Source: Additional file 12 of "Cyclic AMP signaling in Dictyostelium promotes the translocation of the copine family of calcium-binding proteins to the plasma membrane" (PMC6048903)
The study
The authors express copines (proteins with two C2 domains and an A domain) tagged with GFP in Dictyostelium discoideum amoebae, and examine where they are in the cell and how they bind membranes and lipids. One set of experiments films live cells given cAMP, the signal that starving cells use to aggregate and that causes a brief rise in intracellular calcium.

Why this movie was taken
It is the control for the films of GFP-tagged copines. The cell (wild-type axenic strain NC4A2) expresses GFP alone, with no copine attached; green is GFP fluorescence. Cells were starved for 1 h, pulsed with 50 nM cAMP every 6 min for 5 h, plated in buffer with 2 mM caffeine (which blocks their own cAMP production) and 2 mM CaCl2, then stimulated all over with a 5 µM cAMP solution. Single-panel confocal time-lapse, 60x oil objective, one image every 3 s, 17 frames, played at 2 frames per second. No clock or scale bar is visible in the frames supplied; whether the first frame is before or after cAMP addition is not certain.

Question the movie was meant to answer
Where is GFP alone within the cell over time when cAMP is given, and does its distribution change?

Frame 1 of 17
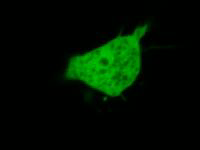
This starved Dictyostelium amoeba has been primed by hours of cAMP pulses, which in other work raises expression of the receptor cAR1 and its signalling machinery. In such cells, cAMP binding activates G proteins, driving Ras and PI3K signalling, actin assembly and a brief rise in cytosolic calcium; caffeine keeps the cell from adding cAMP of its own. Copines could respond to that calcium by binding membranes through their C2 domains. GFP alone has no such domain, so this control asks whether cell movement or shape change could by itself mimic recruitment.

For now, GFP behaves as a freely diffusing protein: it fills the cytoplasm and projections, with no brighter rim at the plasma membrane. Organelles exclude it, leaving dark gaps; the round one near the centre is probably a vacuole or large endosome, and smaller ones may be vesicles or mitochondria. The nucleus cannot be picked out, as expected if GFP, small enough to cross nuclear pores, enters it.

The cell is spread and angular, with a broad, blunt lobe at one end, a narrow projection opposite, and fine filopodia or retraction fibres. The lobe's dimmer edge suggests thinner cytoplasm rather than GFP depletion. A single frame cannot show which end leads, or whether cAMP has arrived.

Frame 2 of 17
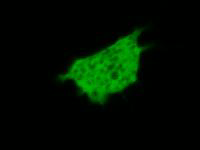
The cell shifts its outline toward its lower side, probably by actin-driven extension there and myosin II-assisted withdrawal opposite. A blunt pseudopod bulges from the lower side and the flank between it and the broad lobe advances, while the long upper margin draws inward, narrowing the lobe to a tapered projection. Faint, detached GFP patches lay just off this flank in the first frame, so part of the pseudopod may already have been present outside the optical section. The upper projection is less distinct, and a second short spike stands where a thin fibre was.

GFP extends into the new pseudopod and remains diffuse, without a membrane rim; the pseudopod's soft, dim margin fits thin cytoplasm. The dark gaps are rearranged. The large round one now lies lower in the cell, but whether it is the same vacuole is uncertain: organelle transport, cytoplasmic flow or a different optical section could each explain it.

The area gained and lost adds up to about a quarter of the cell, a great deal for a nominal 3 s, so a focus shift or a longer real gap, for instance around cAMP addition, probably contributes. In other work, uniform cAMP often causes brief rounding or "cringing"; this cell stays angular, so the response cannot yet be timed.

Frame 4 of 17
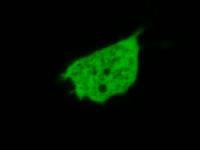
The cell brings a large vacuole into view and carries it toward its lower edge while reshaping that edge. The round GFP-free compartment is sharp and dark at first sight, then moves about one of its own diameters toward the lower pseudopod within 3 s, keeping its size, so over that step it is probably one organelle. A smaller gap beside it shifts less, which argues against simple whole-cell drift. Microtubule motors or local cytoplasmic flow could move it. Its origin is less certain: the compartment seen at frame 2 could be this vacuole or the smaller neighbour, which lies closer and matches it better in depth, so the large one may have newly entered the optical section. It may be an endosome or a contractile vacuole, but it has not visibly discharged.

The lower pseudopod has stopped extending, and its margin is now crisper and brighter, consistent with cytoplasm filling in behind the first protrusion, or with a focus change. Beside it a second small projection has formed across a notch. The tapered end opposite the upper tip has shortened slightly while its base fills, the upper margin near the opposite corner draws in, and the side spike is lost, leaving only a faint trace nearby.

GFP simply follows the cytoplasm into these shapes, with no membrane rim or ring around the vacuole. The cell has not rounded up, so a cAMP response still cannot be timed.

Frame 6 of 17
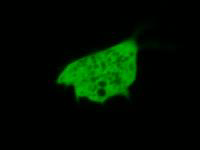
The cell re-extends its tapered end, probably by renewed actin assembly, after that end had shortened. The protrusion first appears as a small loop with a dim centre, then becomes a broad, GFP-filled point within about 3 s. The loop may be a cup-like ruffle or a fold around a thin centre. Its outline is brighter than its centre but dimmer than the cytoplasm of the body, so it is thin cytoplasm rather than concentrated GFP. Geometry alone can thus resemble a membrane rim, a useful caution for the copine films.

Opposite, the upper projection fades and the body draws back slightly, consistent with retraction, though loss of focus may contribute. This hints at a front and rear, but uniform cAMP would not set that direction. Along the lower side, thin points flank inward-curving edges, suggesting a cortex under tension between adhesions.

The large vacuole has nearly stopped. A second GFP-free compartment becomes clear beside it, by swelling, moving or entering focus; a thin band of GFP still separates them, so no fusion is visible. GFP otherwise stays diffuse, without clear cringing.

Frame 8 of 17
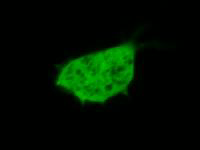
The large vacuole is lost from view next to the lower edge, possibly by discharging. The two GFP-free compartments first slide apart, so they did not fuse while both were in view; about 3 s later only one distinct round gap remains, probably the upper one displaced away from the tapered end. Where the other lay, there is just a small, faint gap. A contractile vacuole can empty through the plasma membrane within seconds, but drift out of the optical section would look the same, and the survivor's identity is not certain.

The cell also becomes more compact: cytoplasm fills the notch beside the tapered end, while the opposite corner draws back. Faint fibres beyond that corner stay nearly in place, which favours true retraction from adhesions over focus loss alone. A faint new spike near the tapered end shows that local protrusion continues, so this is not clear cringing. GFP enters the filled notch without forming a membrane rim.

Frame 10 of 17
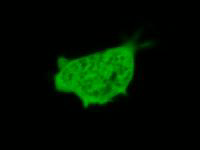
The cell is building a broader front at its tapered end, spreading over about 6% more area in the first 3 s. The point widens into a blunt lobe, then hardly advances, while the faint spike beside it fills more gradually into a triangular flap. Dark gaps are sparse in the lobe, as expected if a dense actin meshwork holds organelles back but lets small GFP through. The opposite corner holds position and its fibres brighten in place, probably coming into focus, so this extension is not matched by rear retraction. The lower spike also lengthens and thickens, so protrusion is still not confined to one end.

A round GFP-free compartment is again distinct near the lower edge, close to where only a faint gap remained at frame 8, then fades within 3 s into a diffuse dim patch. The large vacuole may therefore have slipped out of the optical section and back rather than discharged. In other work, contractile vacuoles of this strain placed in water lasted about 100 s on average (PMC7262877), so emptying, refilling and emptying again within about 9 s is unlikely.

GFP stays cytoplasmic; the lobe's brightness is broad, more like cytoplasmic filling than membrane binding. Clear cringing is still absent.

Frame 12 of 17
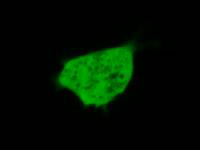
The cell is withdrawing its protrusions on several sides and smoothing its outline, so the broad front I described was short-lived. The lower spike is lost within about 3 s while the triangular flap shrinks; then the flap merges into a rounded shoulder, the lobe draws back to a blunter point and the small spike on the far lower flank flattens. The cell's area in this section falls by about 7% over the two steps. Actin disassembly with myosin II-driven cortical tension would do this. Losing protrusions on several sides together is the nearest sign yet of a cAMP cringe, but the cell is not rounded. A thin, faint fibre also shows ahead of the lobe midway and is gone 3 s later, perhaps a filopodium, faint new fibres appear below the cell, and haze beyond the lobe suggests some focus change.

The rear corner barely moves while its fibres fade in place, which fits thinning or defocus better than retraction.

GFP-free gaps in the rear half rearrange, probably as vacuoles move or change focus. A gap-free oval nearer the lobe may be the nucleus. GFP remains diffuse, with no membrane rim despite the retraction.

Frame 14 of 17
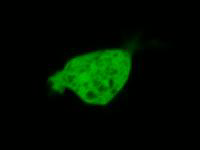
The cell reopens its tapered end as a new pseudopod, probably by a fresh burst of actin assembly, so the withdrawal at frame 12 was not a sustained cringe. A thin, dim sheet with a downward hook appears first; about 3 s later cytoplasm has filled it into a forked projection with a notched tip, perhaps a splitting pseudopod or a cup. The haze I attributed partly to focus at frame 12 may have been the start of this sheet. The new pseudopod lies where the last lobe withdrew some seconds before; in other work, a local SCAR/WAVE memory of about 20 s favours a new pseudopod at the previous one's position (PMC7877599).

Elsewhere the cell loses its fine lower projections, and its rear corner rounds and the rear flank draws back slightly, leaving faint fibres. This gives a clearer front and rear, consistent with myosin II tension around the body.

A large round GFP-free vacuole appears near the lower edge within about 3 s, a speed that favours entry into the optical section over filling. The gap-free oval near the front persists and is about a quarter brighter than the typical cytoplasm, as a GFP-filled nucleus might be, though no marker confirms it. GFP enters the pseudopod as bulk cytoplasm, without convincing membrane enrichment.

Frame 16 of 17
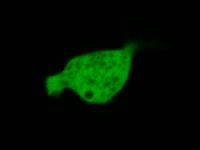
The cell consolidates its new pseudopod into one blunt front instead of splitting it. Cytoplasm fills the notch within about 3 s to make a smooth knob, which then broadens into a squarer lobe with a dim lower margin but barely advances. Actin probably assembles across the whole tip. The lobe lacks organelle gaps, and a small one sits at its neck, as expected if the actin network lets GFP through but holds vesicles back.

At the opposite corner, a short, GFP-filled stub sharpens over both steps. It could be a retracting tail gathering cytoplasm, a renewed protrusion or a structure coming into focus, so the rear rounding I described at frame 14 was not lasting.

The vacuole near the lower edge fades, then returns round, similarly sized and in nearly the same place within 3 s. Movement through the optical section explains this better than discharge and refilling. GFP remains diffuse, without convincing recruitment to the plasma membrane or vacuole.

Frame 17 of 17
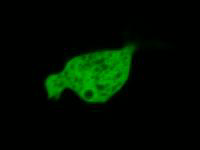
The cell is turning its front downward rather than simply advancing it: the pseudopod's upper corner rounds off while its dim lower margin fills and extends a short way into a blunt, slightly two-pointed edge. Local actin assembly there, with cytoplasm following, would explain this. The body outline and the rear stub hardly change, so the cell as a whole has not moved forward. Faint GFP-poor patches now lie inside the lobe, possibly including the gap from its neck, which weakens my frame 16 suggestion that actin was holding vesicles back.

The vacuole stays in place at a similar size, with no sign of discharge. Gaps elsewhere rearrange, including a larger irregular one beside it, through organelle movement or a change in optical section.

GFP still fills the cytoplasm. The slightly brighter surround of the vacuole is broad and faint, not convincing recruitment. Across the movie, GFP followed cell shape without sustained membrane binding, although without a known cAMP time or calcium readout, this cell alone cannot show that stimulation succeeded.

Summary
This starved amoeba changes shape through protrusion, probably driven by actin, and retraction, probably assisted by myosin II. Its largest change is between frames 1 and 2: the lower side advances and bulges while the upper margin draws in and narrows the broad lobe. That step alters about a quarter of the cell's area, against 4-9% in every later step, so the first interval may include a focus change or be longer than 3 s. The upper projection thins and is gone from focus by 15 s (frame 6), as the tapered end re-extends. That end broadens by 24-27 s (frames 9-10), then the cell pulls in several protrusions by 33 s (frame 12). By 39 s (frame 14) it opens a forked pseudopod at the same end, which becomes one blunt lobe and extends downward by 48 s (frame 17). The opposite margin draws back overall, so the cell's centre shifts toward the tapered and lower sides by about a quarter of its length, although a short stub reappears at the rear late.

GFP fills the cytoplasm and each established protrusion, while vacuoles and other organelles exclude it. Round vacuoles move, disappear and reappear, probably mostly through the optical section. Sustained cringing, the brief rounding that uniform cAMP can cause, is not seen.

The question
GFP alone stays in the cytoplasm throughout and does not visibly redistribute to the plasma membrane or vacuoles, despite large shape changes. Its signal just inside the cell edge stays at 0.76-0.85 of the inner cytoplasm in all frames. In the paper's companion films, the same edge-to-cytoplasm ratio rises from about 0.8 to 2.3 for CpnE-GFP, 0.8 to 1.8 for GFP-CpnF and 0.9 to 1.3 for GFP-CpnB, peaking 21-30 s into each film and then falling, so recruitment of that size would have been seen here. Brightness does vary locally: the loop at frame 5 has an outline brighter than its centre but dimmer than the cell body, and the vacuole at frames 16-17 has a faint, broad surround, but neither is sustained recruitment.

The movie answers clearly where GFP is in this cell, but less completely whether cAMP changes it. The companion films are captioned as taken every 3 s after stimulation; if this one was too, its 48 s should cover most of the calcium rise, which in other work peaks about 12 s after cAMP and returns toward baseline within 50 s (PMC13696953). The moment of addition is still not shown, a pre-stimulus baseline cannot be identified, and there is no calcium readout, so this cell alone does not prove that it responded. Weak or very brief binding could be missed: the companion GFP-CpnA film itself rises only slightly above the control on this measure.

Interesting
First, the cell renews protrusion at the tapered end after the withdrawal at frame 12, and its last pseudopod forms there. A local SCAR/WAVE memory that lasts about 20 s in other work (PMC7877599) could favour that site, as could nearby adhesions. I am fairly sure of the repeated protrusion, unsure of the cause. Imaging an F-actin reporter with a PIP3 reporter, with cAMP addition timed by a co-delivered dye, and comparing SCAR mutants, would test this.

Second, fibres beyond the rear corner stay nearly in place while the cell margin draws back from frame 1 to frame 14. They may be retraction fibres held by adhesions; I am moderately confident. Interference reflection or TIRF imaging, with talin-deficient cells for comparison, would test attachment.

Third, round vacuoles repeatedly appear near the lower edge (frames 4-7, 9 and 14-17). They could be contractile vacuoles docking there or endosomes passing through; identity and continuity are uncertain. Their losses and returns within 3-6 s are faster than the roughly 100 s life of this strain's contractile vacuoles in water (PMC7262877), which favours movement through the section over discharge. Fast z-stacks with dajumin as a contractile vacuole marker and a fluid-phase dextran would distinguish these.

